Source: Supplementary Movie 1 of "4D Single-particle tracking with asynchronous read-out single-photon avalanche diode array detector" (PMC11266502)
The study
The authors add a 5 × 5 single-photon detector array to a confocal laser scanning microscope, so that it follows one particle in 3D in real time while measuring fluorescence lifetime. They test it on beads, then on lysosomes in living cells.

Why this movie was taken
It is the video version of Figure 4a, the live-cell demonstration. A single lysosome, labelled with GFP on the membrane protein LAMP-1, is tracked in a living human neuroblastoma SK-N-BE cell (retinoic-acid differentiated); no drug is mentioned for this example. The background is one still 2D image of labelled tubulin, taken before tracking; it is not a time-lapse. The legend names the dye Abberior LIVE 560, the methods Tubulin Tracker Deep Red. The red line is presumably the lysosome's path, a 2D projection of a 3D track, and the outlined red dot its current position. The beam was re-centred every 2.5 ms. Axes are in µm (10 × 10 µm field). The printed clock reads 66 s in the last frame.

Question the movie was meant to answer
How does a single lysosome move over time, and how does its path relate to the microtubules?

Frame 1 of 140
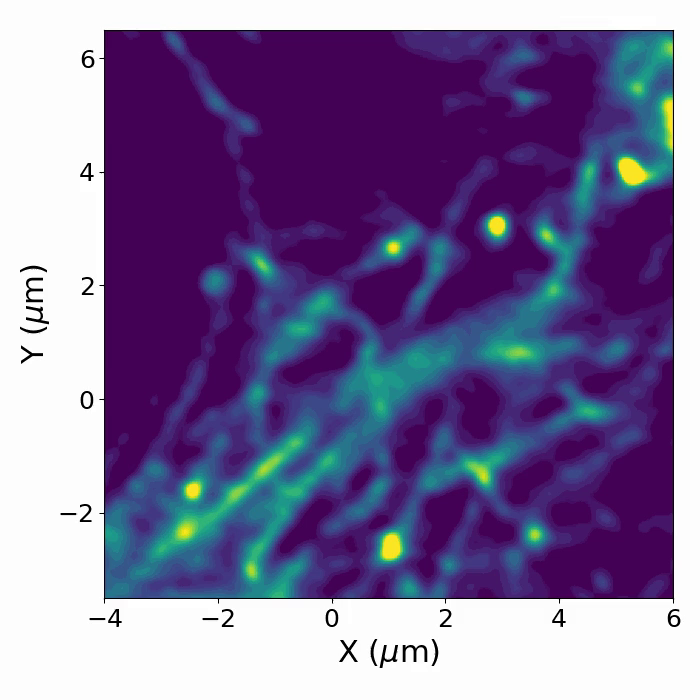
A lysosome in a living, neuron-like neuroblastoma cell is about to be followed across the microtubule network that serves as its transport track. Lysosomes are acidic degradative organelles, and LAMP-1, carrying GFP here, is an abundant protein of their limiting membrane. In other cells, kinesins pull lysosomes toward microtubule plus ends, usually outward, and dynein pulls them toward minus ends. Between runs they pause, jiggle in the crowded cytoplasm or stay tethered to other organelles. The experiment asks how one lysosome divides its time among such states, and whether its runs follow microtubules.

For now only the tubulin map is shown: no path or position marker has been drawn, so the lysosome's motion is still unknown. The microtubules form a broad diagonal band, probably many filaments bundled or overlapping below the resolution limit, with thinner strands branching and crossing around it. Such crossings are places where a cargo could switch track or stall. The compact bright spots are not filament-shaped; they may be dye accumulated in vesicles or filaments seen end-on, and none can be identified as the tracked lysosome. Because this map was taken before tracking, microtubules may since have shifted, and dark areas may still hold faint or out-of-plane ones.

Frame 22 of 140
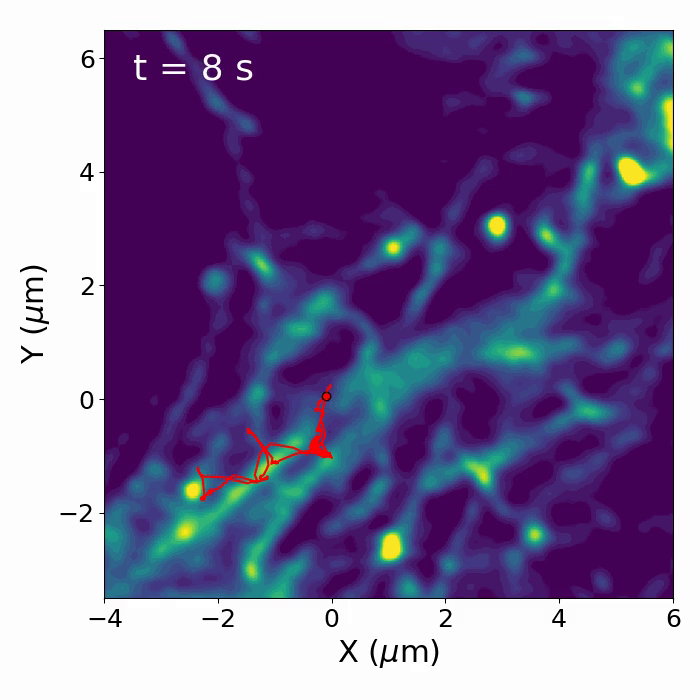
The lysosome makes a fast trip out and back and then stalls, which is probably motor-driven transport interrupted by confinement. From near the origin it moves to the edge of the microtubule band, then travels over 2 µm along it between about 1 and 2 s. That rate is too fast and directed for free diffusion of an organelle this size. It then reverses and, apart from a short side excursion, largely retraces its projected route by about 4 s. The companion 3D view of this same track (Supplementary Movie 2) shows it shifting more than 1 µm in depth during the return, so at least the last part probably runs on another microtubule. Backtracking still fits opposing kinesin and dynein alternating; without filament polarity, neither direction can be assigned to a motor.

From about 4.5 to 7 s it jiggles within a few hundred nanometres near the bend in its route, perhaps held by a filament crossing, a tether or a motor tug-of-war. By 8 s it lies close to its start in projection, but about 2 µm away in depth, so it has changed level in the cell.

The outing follows the band's overall direction, but its sharp corners cut across the bright bundles, suggesting track switching, unresolved filaments or microtubules that shifted after the map was taken.

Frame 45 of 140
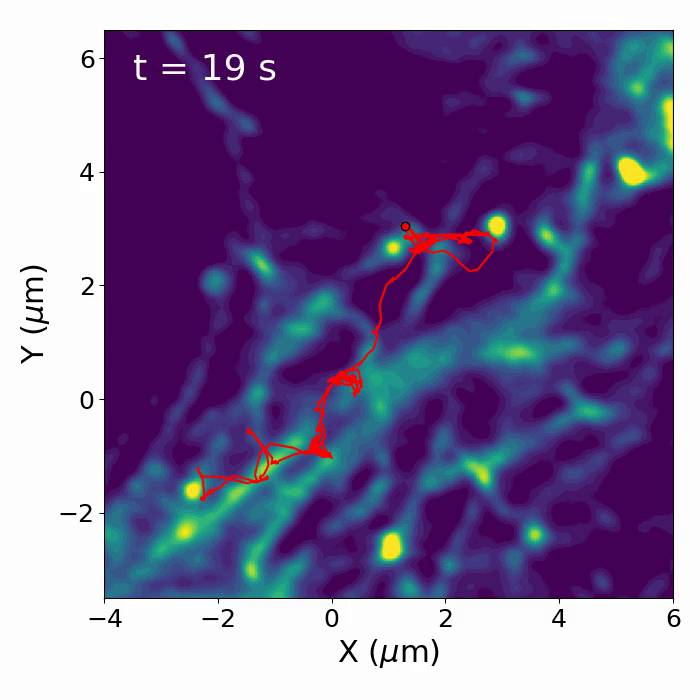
The lysosome leaves its starting area in a fast, directed run, then begins shuttling along a new stretch. From 8 to nearly 12 s it jiggles within roughly half a micrometre where a thin curved strand meets the thick band, perhaps waiting for motors to engage a new track. It then covers about 4 µm in some 1.5 s, a sustained 2–3 µm/s that strongly favours motor transport. This is faster than the averages of about 0.4–0.7 µm/s for endolysosomes (PMC5482975) and 1.2 µm/s for dynein–dynactin (PMC13016606) in other cells, so it is probably a brief peak with little resistance.

By 15 s it has returned over 1.5 µm along a straighter route. It jiggles between two short strands until about 17 s, goes 0.7 µm back out along that stretch, pauses there for about 1 s within less than 0.1 µm, and by 19 s has returned to its near end. In the companion 3D view, the first return and the last one arch over almost the same line, well away in depth from the outward run. That reuse suggests a real filament guides it, with motor direction switching, although the line crosses tubulin-poor areas and links no continuous imaged strand. An out-of-plane microtubule fits best, but a faint or displaced one is possible. The outward run follows the curved strand only briefly, so the still map explains only part of this path.

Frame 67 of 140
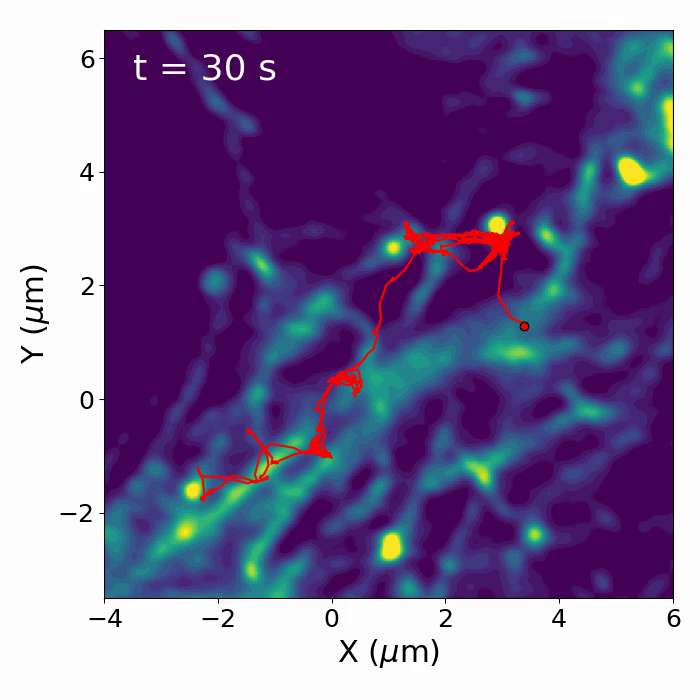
The lysosome stops shuttling, is held at one end of its route, then breaks away towards the thick microtubule band. By 21 s it has crossed from the near end again, about 1.7 µm, in a lane just beside the straight stretch. It dips along the right limb of its earlier curved detour at about 20.5 s, returns, and dips again at 23 s beside the compact bright tubulin-channel spot. In the companion 3D view this crossing lies more than 1 µm away in depth from the earlier arch, so it probably uses a different track at another level. The repeated dips still suggest local guidance, probably by unimaged microtubules.

From about 24 to 30 s it jiggles within roughly half a micrometre beside the spot, perhaps held by a filament junction, an organelle contact or opposing motors; in other cells, endolysosomes pause at tight microtubule intersections (PMC5482975). It then escapes within about half a second, in a smooth run of at least 1.4 µm at about 3 µm/s. That speed and directedness fit one motor team winning or a new track being engaged. The run crosses a tubulin-poor gap before entering the band, so its track is not visible on the still map.

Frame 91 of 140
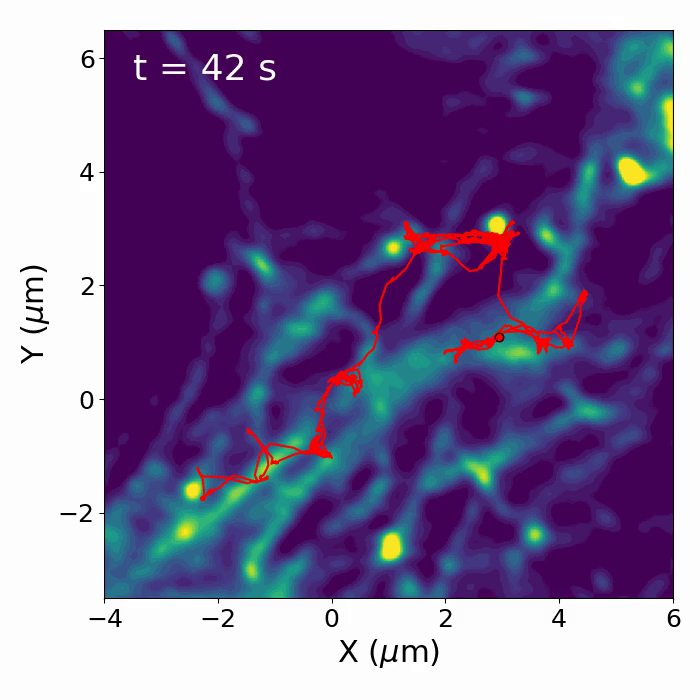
The lysosome enters the thick microtubule band and resumes shuttling, now along the band instead of across it. By 32 s it has run on to the far side of the brightest tubulin patch, reversed and swept back nearly 2 µm, covering almost 3 µm of path in about 2 s, again a rate that favours motors over diffusion. It jiggles at that end until about 34 s, returns over the same shallow arch by 36 s, then makes a fast side trip of about 1 µm off the band. At the tip it stops from about 37.5 to 40 s, staying within less than 0.1 µm, much stiller than its usual jiggling. That fits a firm tether, or motors bound without stepping, better than loose confinement. It then returns, lingers for about 1 s near the band's edge, and by 42 s is heading back along the arch.

These three passes give the best match so far between path and imaged microtubules, though a dense band makes some overlap likely. They also share one depth within a few hundred nanometres in the companion 3D view, so repeated reversals suggest opposing motors on one track or on close parallel ones. The side trip runs through dim tubulin, roughly parallel to a bright branch, so it may follow a faint or shifted filament. Despite the activity, the lysosome ends only about half a micrometre from its 30 s position.

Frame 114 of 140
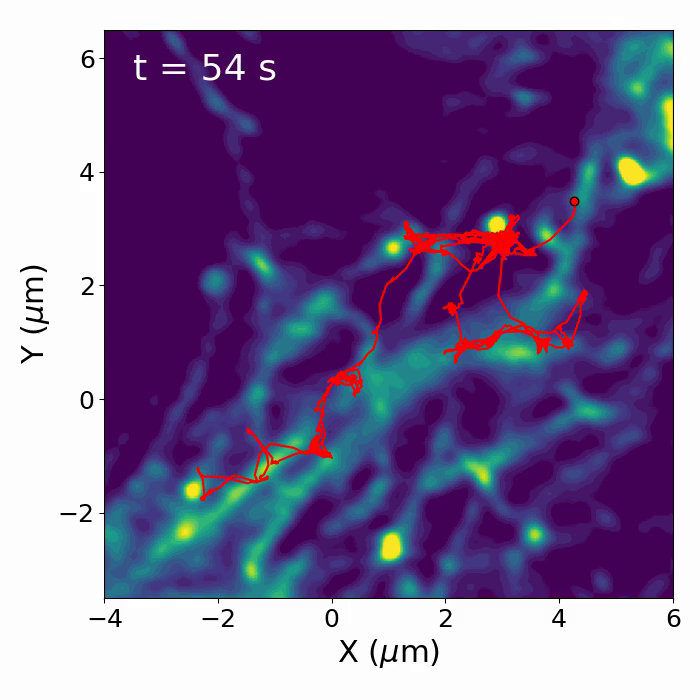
The lysosome leaves the thick band by a new route, returns to its earlier holding site, then escapes along another. By 44 s it has run back along the arch and turned off at its end. After about 2 s held within roughly 0.1 µm just outside the band, it covers at least 1.6 µm and is back beside the compact bright spot by 46 s, rejoining the right limb of its old detour on the way.

It stays within about half a micrometre there until about 51 s, at nearly the same depth as before in the companion 3D view. Coming back by a different path to the same place makes this site look like a junction where several tracks meet, though a recurring organelle contact could also hold it. A short outing and return between 51 and 52 s looks like more of the same hold, but the 3D view shows the lysosome moving some 2 µm in depth. It has therefore left the site along a steep track and only appears beside the spot until 53 s.

From that new level it breaks out by 54 s along the line of the outing, covering about 2 µm in 1 s, which favours motor transport. It passes a short bright strand and reaches the edge of a tubulin-rich branch, but also crosses dim tubulin, so its track there remains unseen.

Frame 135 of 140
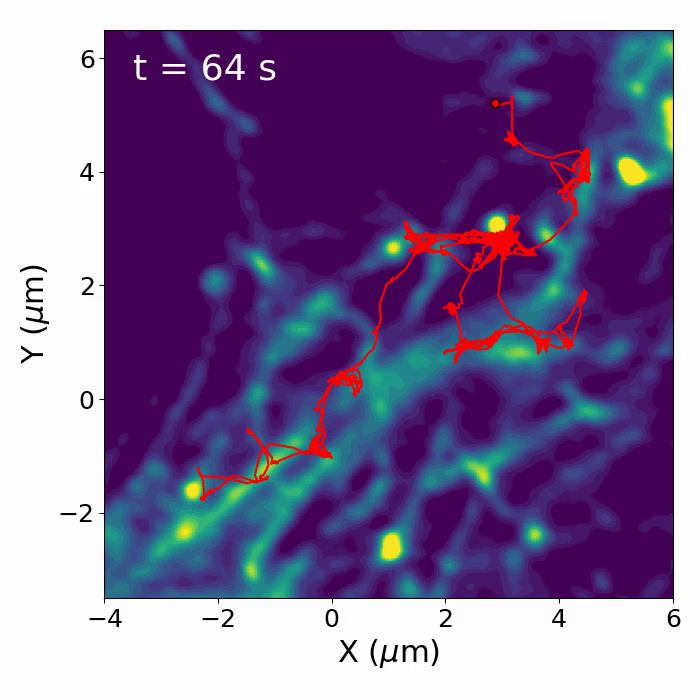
The lysosome appears held at the tubulin-rich branch for about 7 s, then leaves into a region with almost no imaged microtubules. At about 55 s it makes a sharp out-and-back excursion of about half a micrometre off the branch. In the companion 3D view this is mostly a plunge of about 2 µm in depth within half a second, too fast for diffusion, so the lysosome changes level here and probably changes track. From then until 61 s it stays within roughly 1 µm, with short back-and-forth moves, many of them along the branch's edge. That alignment suggests brief engagements with filaments there, perhaps with opposing motors or a tether preventing a longer run, although random motion in a confined space could contribute.

By 62 s it has broken away, covering about 1.4 µm in roughly half a second, a smooth run near 3 µm/s that again favours motors. It passes a faint tubulin patch and jiggles for about 2 s within roughly 0.1–0.2 µm. At about 64 s it moves 0.7 µm in a nearly straight line and turns almost at a right angle. Such a turn could be a switch between crossing tracks, but the lysosome is also moving about 1 µm in depth, so a steeply tilted path could look like a corner in projection. Those tracks, if present, are missing from the still map, so the branch accounts for the stay better than for the escape.

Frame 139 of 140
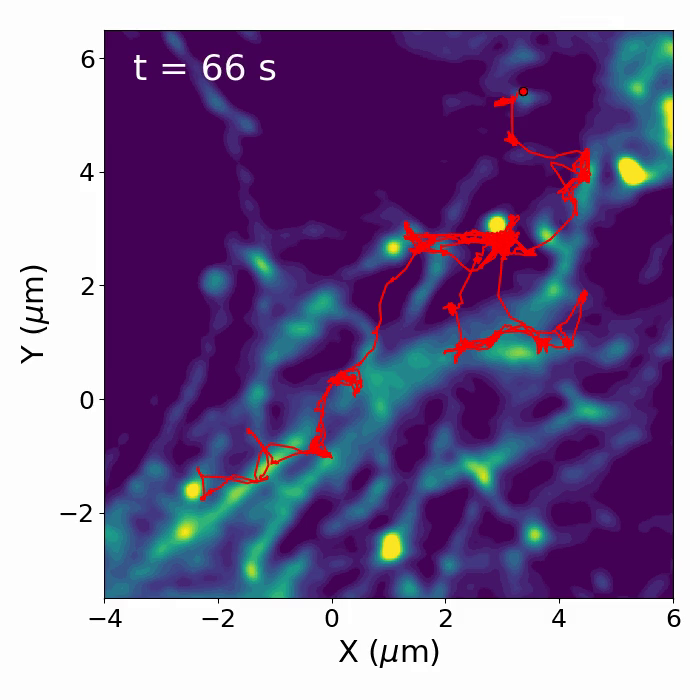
The lysosome appears to shuttle over a short distance, ending about half a micrometre from its 64 s position. Between 64 and 66 s it thickens the stretch just beyond its right-angle turn, a strip roughly 0.4 µm long and much narrower. It then backs up past the corner, and the recording ends with it at the edge of a small, isolated tubulin patch. This looks like a loose tether or confined diffusion, but in the companion 3D view the lysosome moves about 1 µm in depth, lingers, and comes back by the end. It is therefore still making out-and-back moves, probably on a steeply tilted track that the projection compresses into a short strip, and the apparent corner is weak evidence for two crossing tracks.

Over 66 s the lysosome is displaced only about 6 µm from its start in projection, despite a path of more than 50 µm. Its fast runs, probably motor-driven, last from half a second to about two seconds and are separated by reversals and longer holds. The path matches imaged microtubules best along the thick band and, less closely, at the edge of the tubulin-rich branch, but many runs cross dim tubulin, so the still map cannot show which filaments carried it.

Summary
Lysosomes are carried along microtubules by kinesin and dynein, and can pause when motors oppose each other, tracks cross or tethers hold them. Here one LAMP-1-GFP lysosome alternates between fast runs, probably motor-driven, and local holds. By about 4 s it makes a round trip of over 2 µm each way along the microtubule band, is held until 7 s and returns near its start in projection by 8 s. After jiggling until nearly 12 s, it runs about 4 µm in 1.5 s and shuttles across a nearly straight stretch until about 23 s. It is held beside a compact bright tubulin-channel spot (24–30 s), escapes in half a second, enters the thick band and shuttles there until about 42 s, with one very still stop at the tip of a side trip (37.5–40 s). It returns to the holding site by 46 s and leaves the area by 54 s. It then stays at a tubulin-rich branch until 61 s, escapes at about 3 µm/s, turns sharply at about 64 s and ends about 6 µm from its start. The companion 3D view of the same track (Supplementary Movie 2) shows that it also roams about 3 µm in depth, so some apparent retracing and holding is an effect of projection.

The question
The movie answers partly. It shows clearly how the lysosome moves: runs of half a second to two seconds, frequent reversals, reused routes and longer holds (frames 22, 45, 67, 91, 114 and 135). The link to microtubules is weaker. Path and tubulin agree best along the thick band (frame 91) and, less closely, at the edge of the tubulin-rich branch (frame 135), but overlap is easy where tubulin is dense: shifting the whole path at random over the map gives as much overlap about one time in five. The straight stretch (frames 45 and 67) and the final escape (frames 135 and 139) cross tubulin-poor areas. Since the map is a still 2D image taken earlier and the path is a projection, individual tracks, filament polarity and the responsible motors cannot be identified.

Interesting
1. The lysosome returns by a different route, and at nearly the same depth, to a site beside the compact bright spot and stays there again (24–30 and 46–51 s). The site could be a track junction or an organelle contact. The return is clear, but its cause is uncertain. Live imaging of microtubules with ER or endosome markers during tracking could separate these.

2. The lysosome reuses one nearly straight line through dim tubulin (14–19 s), following almost the same arch in 3D, then crosses beside it more than 1 µm away in depth (by 21 s). Out-of-plane microtubules at two levels are likely, though ER or actin could guide it. Simultaneous 3D tubulin imaging, or microtubule depolymerization with an actin-disruption control, would test this.

3. The lysosome reverses often, on the band in closely overlapping lanes at one depth (31–43 s). Opposing motors on one filament, or switching between antiparallel filaments, could do this; I cannot choose between them. Acute inhibition of dynein or kinesin, combined with plus-end imaging to reveal polarity, would help, repeated over many lysosomes.

